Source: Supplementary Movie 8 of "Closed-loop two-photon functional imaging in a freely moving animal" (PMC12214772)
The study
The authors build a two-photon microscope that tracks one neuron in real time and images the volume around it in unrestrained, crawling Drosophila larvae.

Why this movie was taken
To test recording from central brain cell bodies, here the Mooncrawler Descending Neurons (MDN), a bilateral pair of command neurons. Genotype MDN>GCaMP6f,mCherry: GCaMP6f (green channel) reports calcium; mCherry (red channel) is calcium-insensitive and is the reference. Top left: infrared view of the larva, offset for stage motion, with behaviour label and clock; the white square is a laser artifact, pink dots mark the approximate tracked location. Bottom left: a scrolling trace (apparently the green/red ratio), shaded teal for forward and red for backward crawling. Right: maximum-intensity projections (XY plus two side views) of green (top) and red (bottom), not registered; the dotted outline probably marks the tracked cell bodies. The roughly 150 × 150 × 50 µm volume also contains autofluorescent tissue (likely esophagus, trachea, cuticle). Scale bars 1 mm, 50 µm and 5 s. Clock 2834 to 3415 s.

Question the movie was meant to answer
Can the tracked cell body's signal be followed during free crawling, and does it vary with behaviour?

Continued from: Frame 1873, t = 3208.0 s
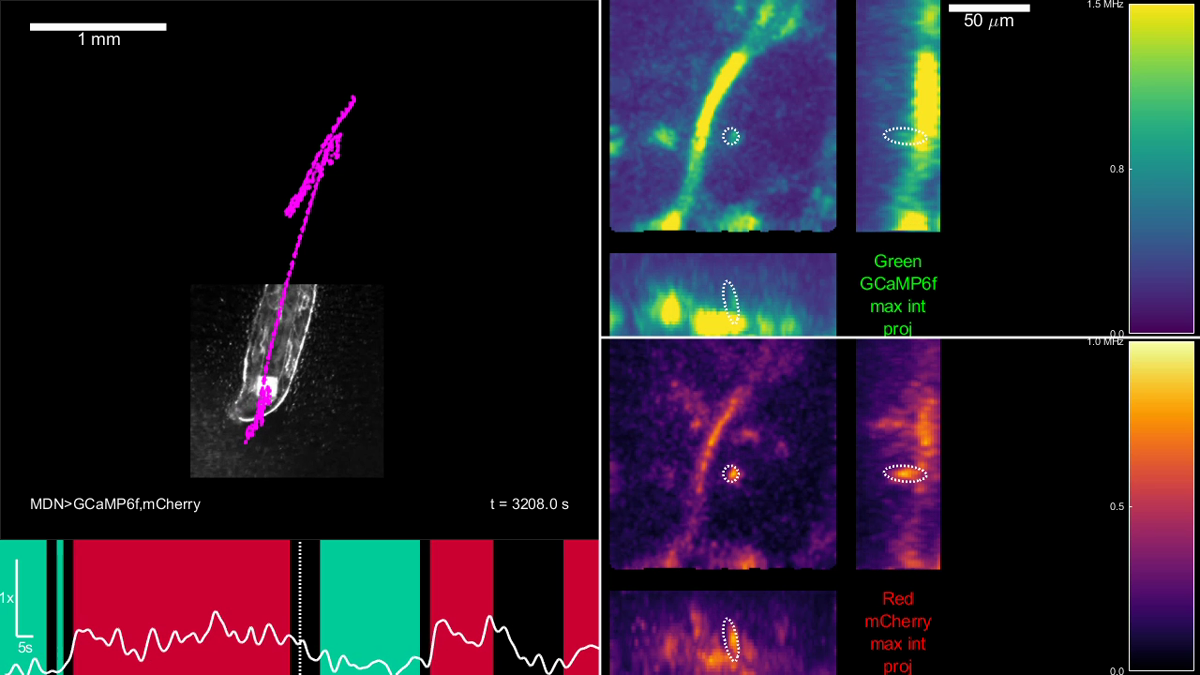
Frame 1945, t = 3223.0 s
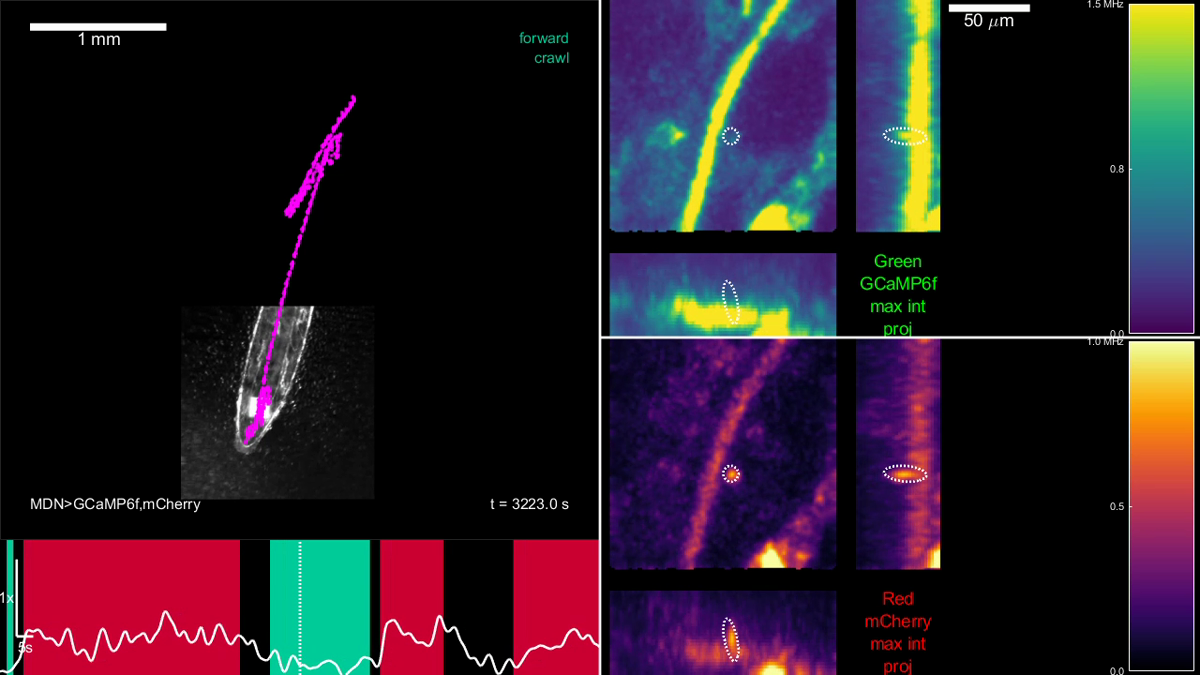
The MDN cell is winding down while the larva settles back into forward crawling, as after the first reversal. Its ratio falls from about 0.4x to roughly 0.15x above the floor by 3213 s, rebounds to nearly 0.3x as the forward label begins near 3214 s, touches the floor at about 3218 s and then ripples up to 0.2x. Forward crawling therefore restarts with a little calcium remaining, probably because MDN drive is already too weak to hold forward circuits off, or because somatic calcium lags behind spiking.

The head straightens by about 3211 s and the cell moves a little over 0.1 mm headward before the label, so recovery begins in the unclassified gap. Only about another 0.05 mm follows, so forward propulsion is still weak. The larva ends up pointing much as before, so the head sweep did not lead to a new direction.

mCherry still marks the cell clearly. The GCaMP6f patch inside the side-view outline probably belongs to neighbouring tissue at the same level, since no matching spot appears from above and the ratio stays low.

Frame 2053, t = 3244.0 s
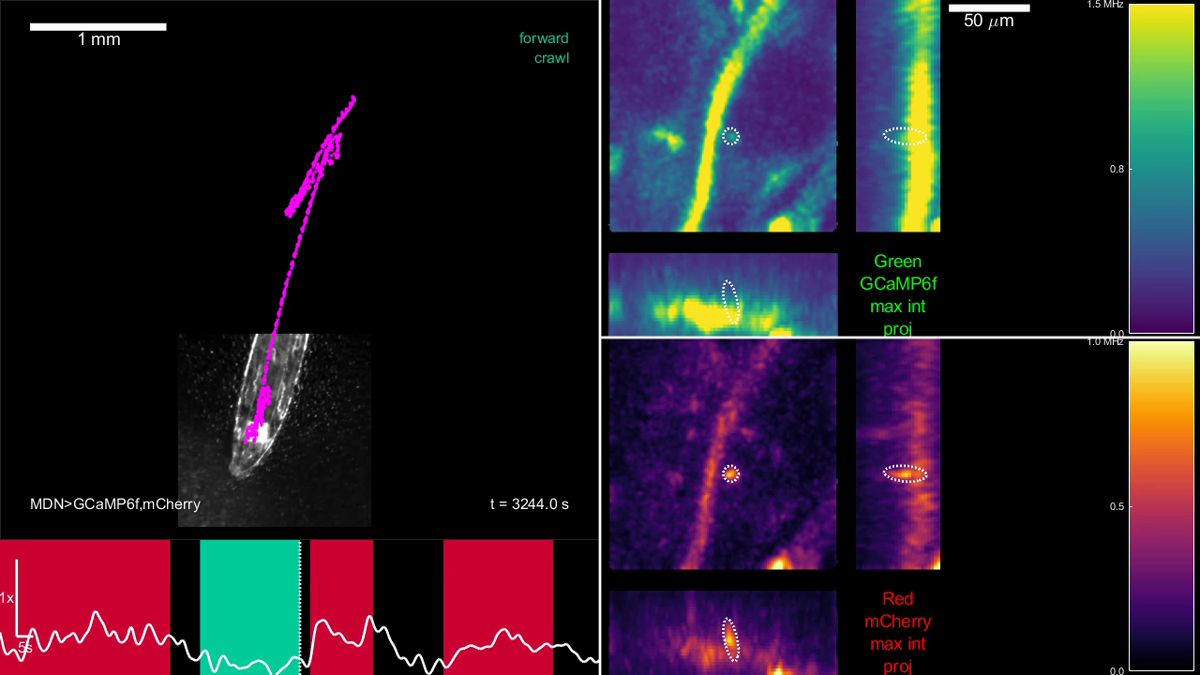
The MDN cell stays quiet through this third forward bout, and its small residual signal fades: the ratio ripples from about 0.15x down to its floor near 3236 s, then makes one brief bump of about 0.2x as the forward label expires. The larva carries the cell about 0.2 mm headward, roughly 10 µm/s, which completes its recovery of the ground lost to the second reversal.

Clearing the residual calcium therefore does not restore vigorous crawling. After the first reversal progress reached about 22 µm/s, so my link between fading MDN drive and stronger propulsion is weakened; the state of the wave circuits or sensory input probably sets the pace.

mCherry marks the cell clearly, and a faint GCaMP6f signal now appears within the outline from above, but the low ratio argues against activation. Forward crawling has ended with no clear preceding MDN climb. The plotted surge and next reversal lie about 3 s ahead, so any MDN lead must be short.

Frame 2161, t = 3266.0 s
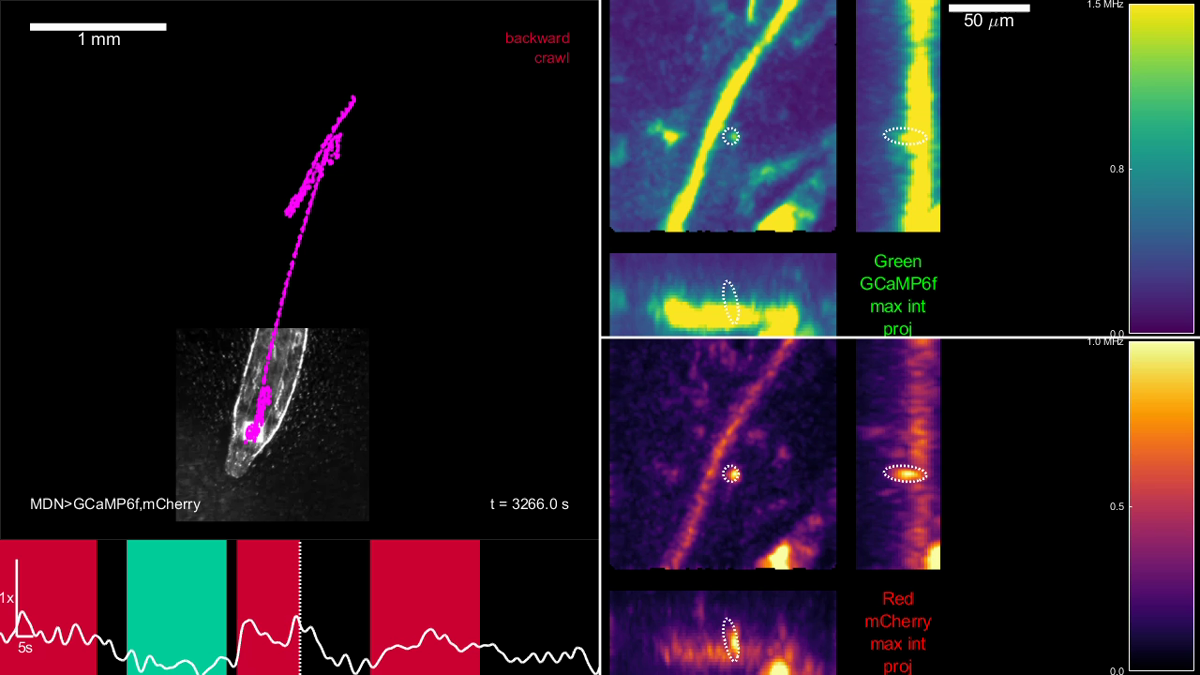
The MDN cell switches on for a third, shorter reversal, but this time its calcium follows the first movement instead of leading it. The front of the body pulls back about 0.08 mm and the head swings to one side at about 3245 to 3246 s, so a head sweep again comes before reversal. The ratio is still only about 0.1x then; it surges from about 3246.5 s, the backward label starts near 3247 s, and it reaches roughly 0.7x within 4 s. Here MDN may be answering whatever ended forward crawling, an abrupt sensory input or feedback from the movement, and the surge outlasts the head sweep by many seconds.

The ratio dips to about 0.35x while the body lies still, then peaks near 0.75x at about 3265 s, together with a second pull-back of about 0.07 mm and the end of the label. Reversal can therefore end without a prior fall in MDN calcium, perhaps because downstream circuits disengage first or somatic calcium lags firing. The cell retreats only about 0.05 mm net, despite a mean ratio close to the second bout's, so MDN signal strength alone does not set backward progress.

mCherry keeps its usual average while a small GCaMP6f spot lies within the outline, favouring real calcium over a loss of reference signal, although movement may sharpen the second peak.

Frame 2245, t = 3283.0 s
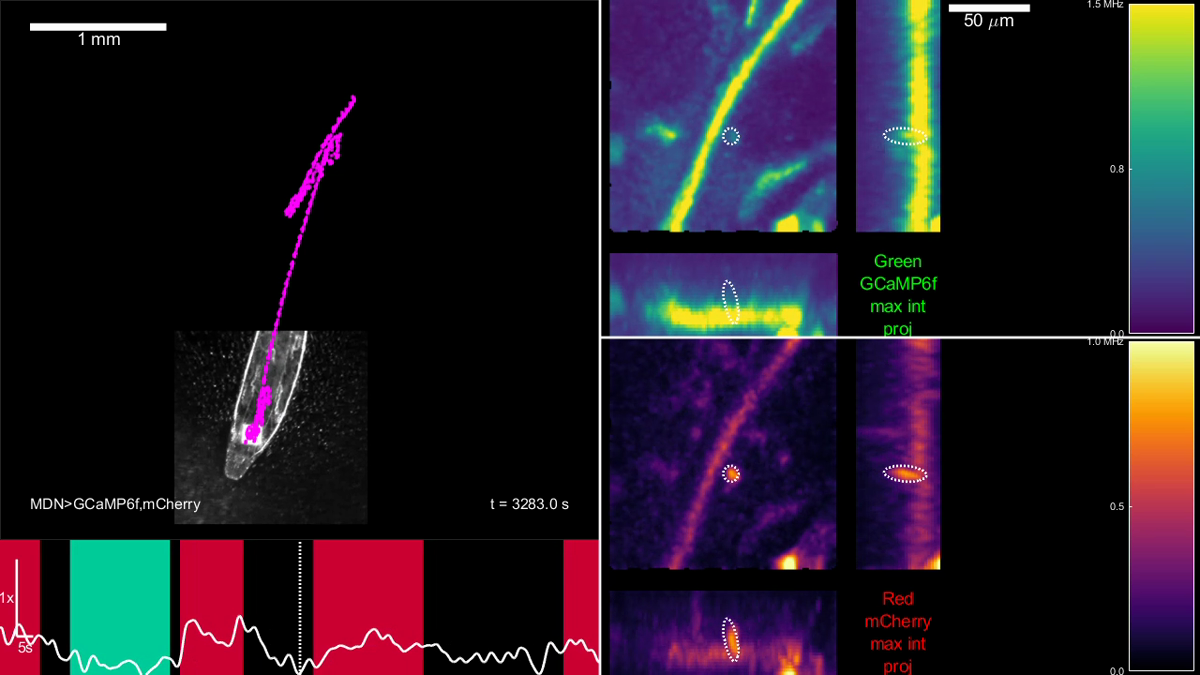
The MDN cell switches off while the larva pauses, so low MDN calcium here does not release forward crawling as it seemed to after the earlier reversals. From about 0.7x above its floor at the end of the backward label, the ratio eases to a shoulder of 0.55 to 0.6x that lasts until about 3270 s, drops to roughly 0.2x by 3274 s, and reaches the floor near 3282 s after one small bump. GCaMP6f loses its spot while mCherry still marks the cell, so the cell has not left the tracked volume.

The whole drop follows the label, which fits somatic calcium lagging the end of drive, or MDN firing briefly outlasting effective backward crawling.

Near 3271 s, while the ratio is already falling, the cell jerks about 0.05 mm tailward and returns as the strand folds. This could be an aborted backward contraction, and it brings no calcium rise, so neither the movement nor its feedback drives the cell here. Otherwise the larva barely moves. Forward circuits probably need their own excitation, not only MDN silence. The next backward label lies about 4 s ahead.

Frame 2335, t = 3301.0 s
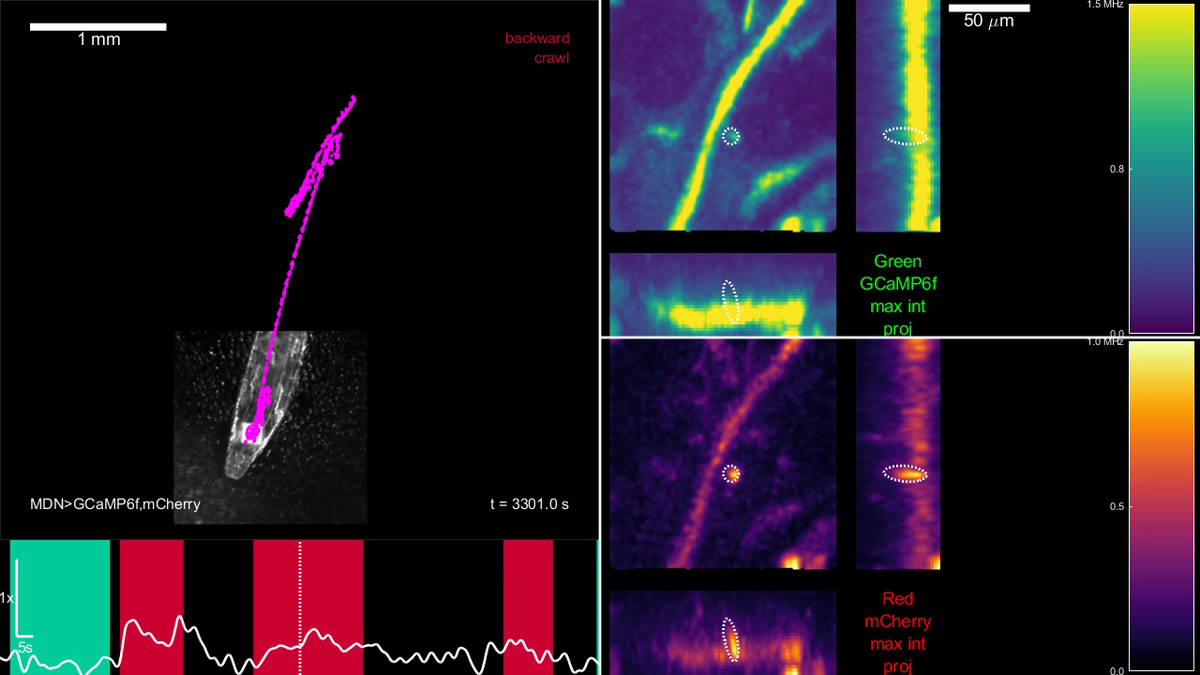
The MDN cell switches on again as the larva enters a fourth backward-labelled bout near 3287 s, but its drive barely moves the animal. A small bump of about 0.15x comes at 3285 to 3286 s and falls back; the ratio then rises from about 3288 s, climbs to roughly 0.3x above its floor by about 3292 s, and levels off near 0.35x. As in the third reversal there is no clear lead, so calcium timing cannot show that MDN starts the bout.

Between about 3285 and 3288 s the strand bends and the front of the body pulls back about 0.05 mm, spanning the start of the label. It then returns, and the cell shows no net retreat by 3301 s. The movement may be an early, weak backward contraction, and later waves may be too feeble or slow to displace the body. The ratio climbs to its plateau after the cell has settled and holds it for about 10 s of near stillness, which a passing movement explains poorly.

mCherry keeps its usual average within the outline and a faint GCaMP6f signal is visible there, so a lost reference signal does not explain the raised ratio. Moderate MDN activity therefore accompanies a backward state without guaranteeing backward travel. The plotted peak lies about 4 s ahead.

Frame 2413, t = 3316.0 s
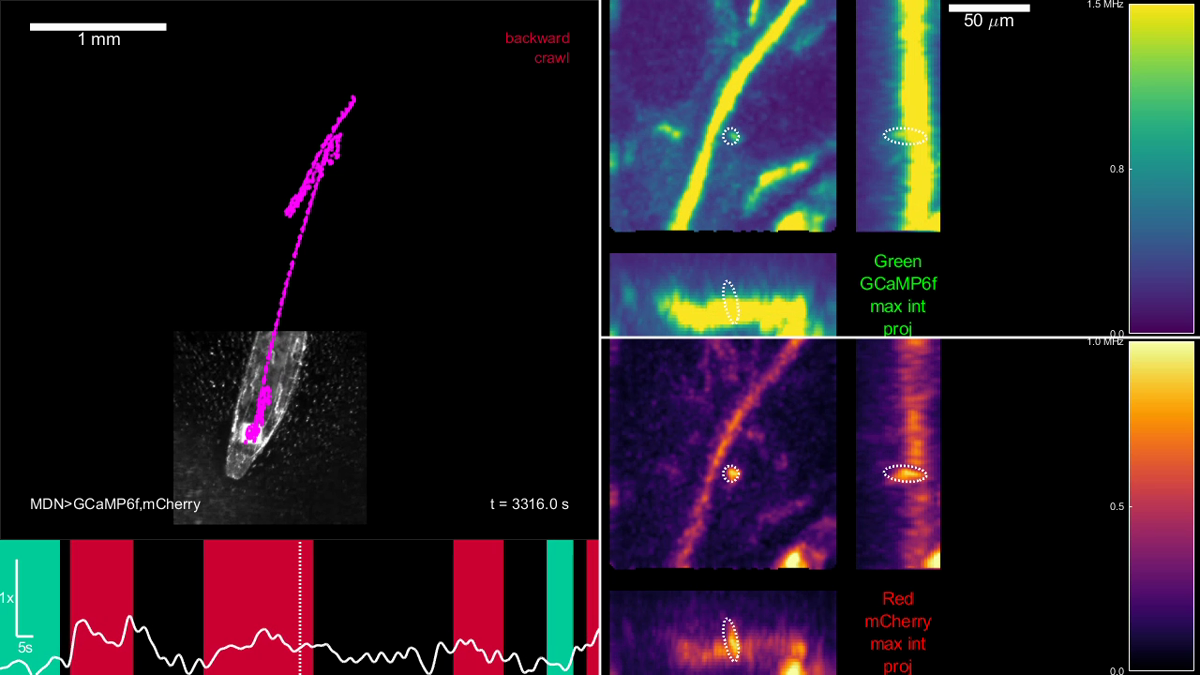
The MDN cell gives its strongest response of this fourth reversal and then begins to wind down, still without carrying the larva backward. From about 0.35x above its floor, the ratio climbs to nearly 0.6x near 3305 s, shows a shoulder around 3309 s, and eases to about 0.3x while the backward label persists, as in the first reversal's long decline.

Near 3303 s the head and tracked cell jerk roughly 0.06 mm tailward and the strand bends, but both have nearly recovered by 3306 s. This is probably one brief backward contraction that fails to become sustained travel, supporting my idea of feeble waves. The calcium peak comes about 2 s after the pull. Feedback from the contraction, or a shared command driving both, could raise MDN activity, but a GFP-expressing MDN larva in the same study shows ratio rises with the same 1 to 2 s delay, so part of this peak may be motion even though mCherry marks the cell clearly again.

For the next 10 s the larva barely moves while calcium stays above its floor, so moderate MDN drive is probably insufficient for propulsion here.

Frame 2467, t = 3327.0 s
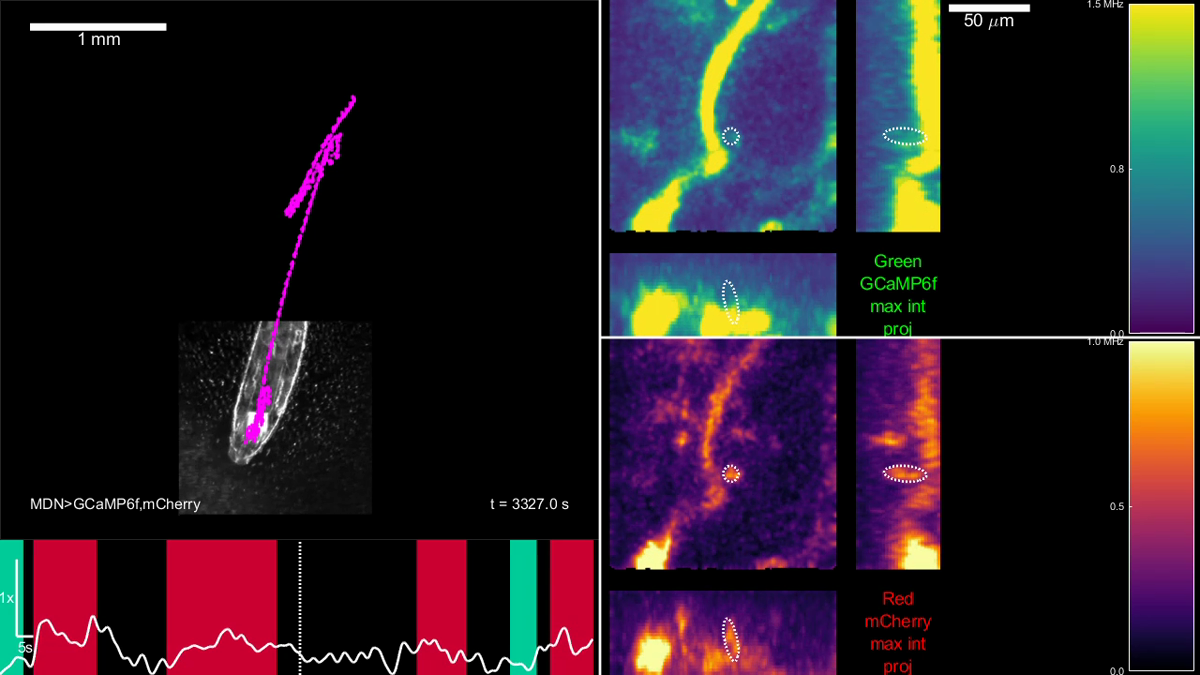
The MDN cell stays weakly active as the fourth reversal ends, rather than switching off. Its ratio holds at roughly 0.3 to 0.4x above the floor, with no sharp drop when the backward label expires near 3320 s, and slips to about 0.25x only after 3324 s. No forward bout follows, so the larva is caught between programs: MDN drive is probably too weak to move it backward, while forward circuits lack excitation or remain partly suppressed.

The head makes two brief retractions. By 3318 to 3320 s the cell has moved roughly 0.1 mm tailward and the strand folds; recovery is gradual, to about 3325 s. A similar retraction is under way at 3327 s, now outside any backward label. These are probably repeated contractions that fail to propagate, extending the pattern seen near 3303 s.

mCherry still marks the cell, and GCaMP6f shows no distinct spot by the end. The ratio makes no large surge with either retraction, so neither movement nor feedback from it strongly drives the signal.

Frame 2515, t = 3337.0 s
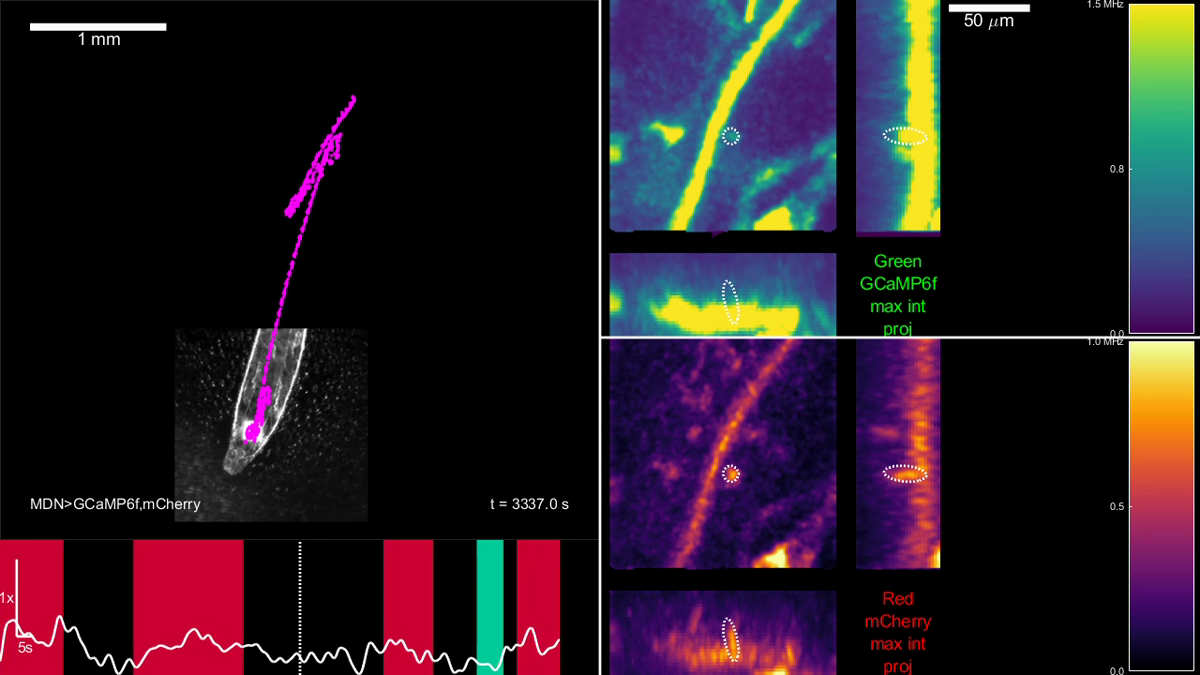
The MDN cell settles to low calcium as the larva releases its second retraction and then holds almost still, with no new program taking over. From about 0.25x above its floor the ratio falls to roughly 0.1x, then only ripples up to about 0.2x. A reversal command is probably nearly absent, yet no forward bout starts, which again suggests that forward circuits need their own excitation.

The front of the body re-extends by about 3332 s: the cell moves roughly 0.06 mm headward, the head tip about 0.1 mm, and the folded strand straightens. This completes another contract-and-relax cycle without travel. The ripples continue every few seconds while the body is still, so gross displacement cannot explain all of them; small internal movements, noise or weak fluctuating input could.

mCherry marks the cell throughout, with only faint GCaMP6f at its position from above. A brighter GCaMP6f patch beyond the strand probably accounts for the side-view signal near the outline; whether it is the partner MDN or autofluorescent tissue is unclear.

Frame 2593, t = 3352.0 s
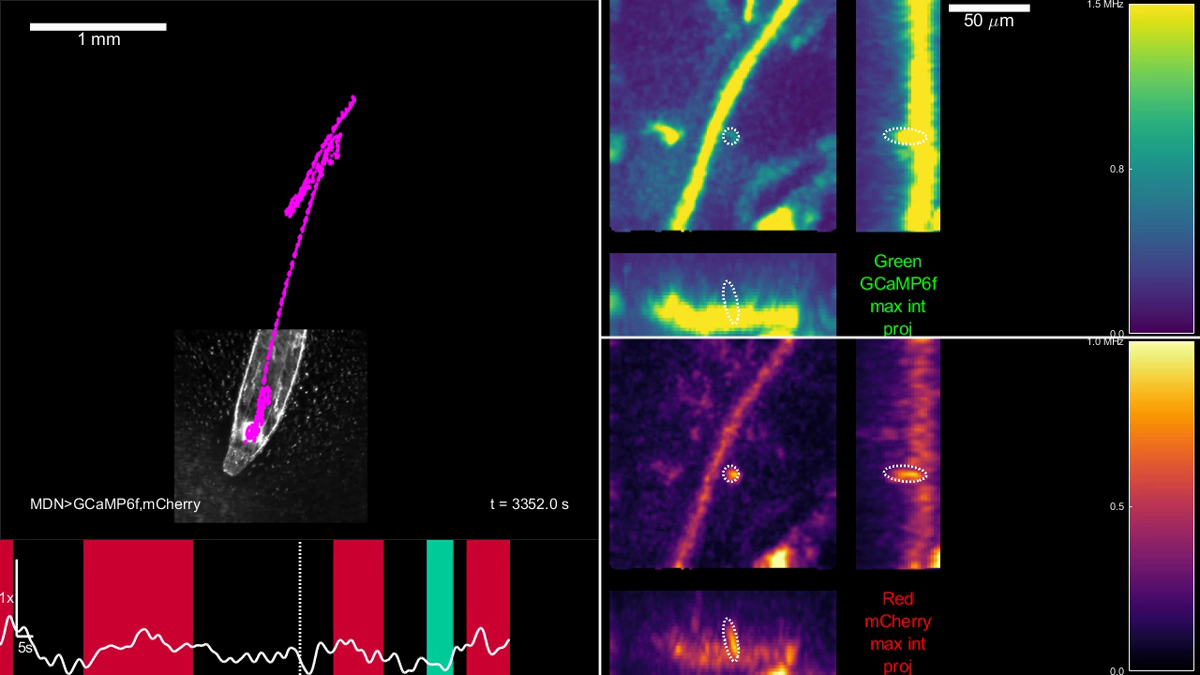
The MDN cell stays at low calcium and the larva remains stalled between programs, repeating small retractions without travelling. The ratio ripples around 0.15 to 0.25x above its floor, reaches only about 0.3x near 3350 s, and is falling again by 3352 s.

The front of the body pulls back at about 3339 to 3340 s and again near 3347 s. Each time the cell moves roughly 0.03 to 0.06 mm tailward and the strand bends, then both recover within about 3 s. The contractions that accompanied MDN activity earlier therefore continue without strong MDN activation. Head or thoracic motor circuits can probably generate them with little MDN drive, which weakens my reading of them as failed backward waves.

Both retractions come with a small ratio bump of about 0.1x, which could be sensory feedback or residual motion; bumps of this size also occur in GFP-expressing MDN larvae, so they are not evidence of firing. mCherry still marks the cell at the end, while GCaMP6f shows no distinct spot, so the low ratio is not from losing the cell.

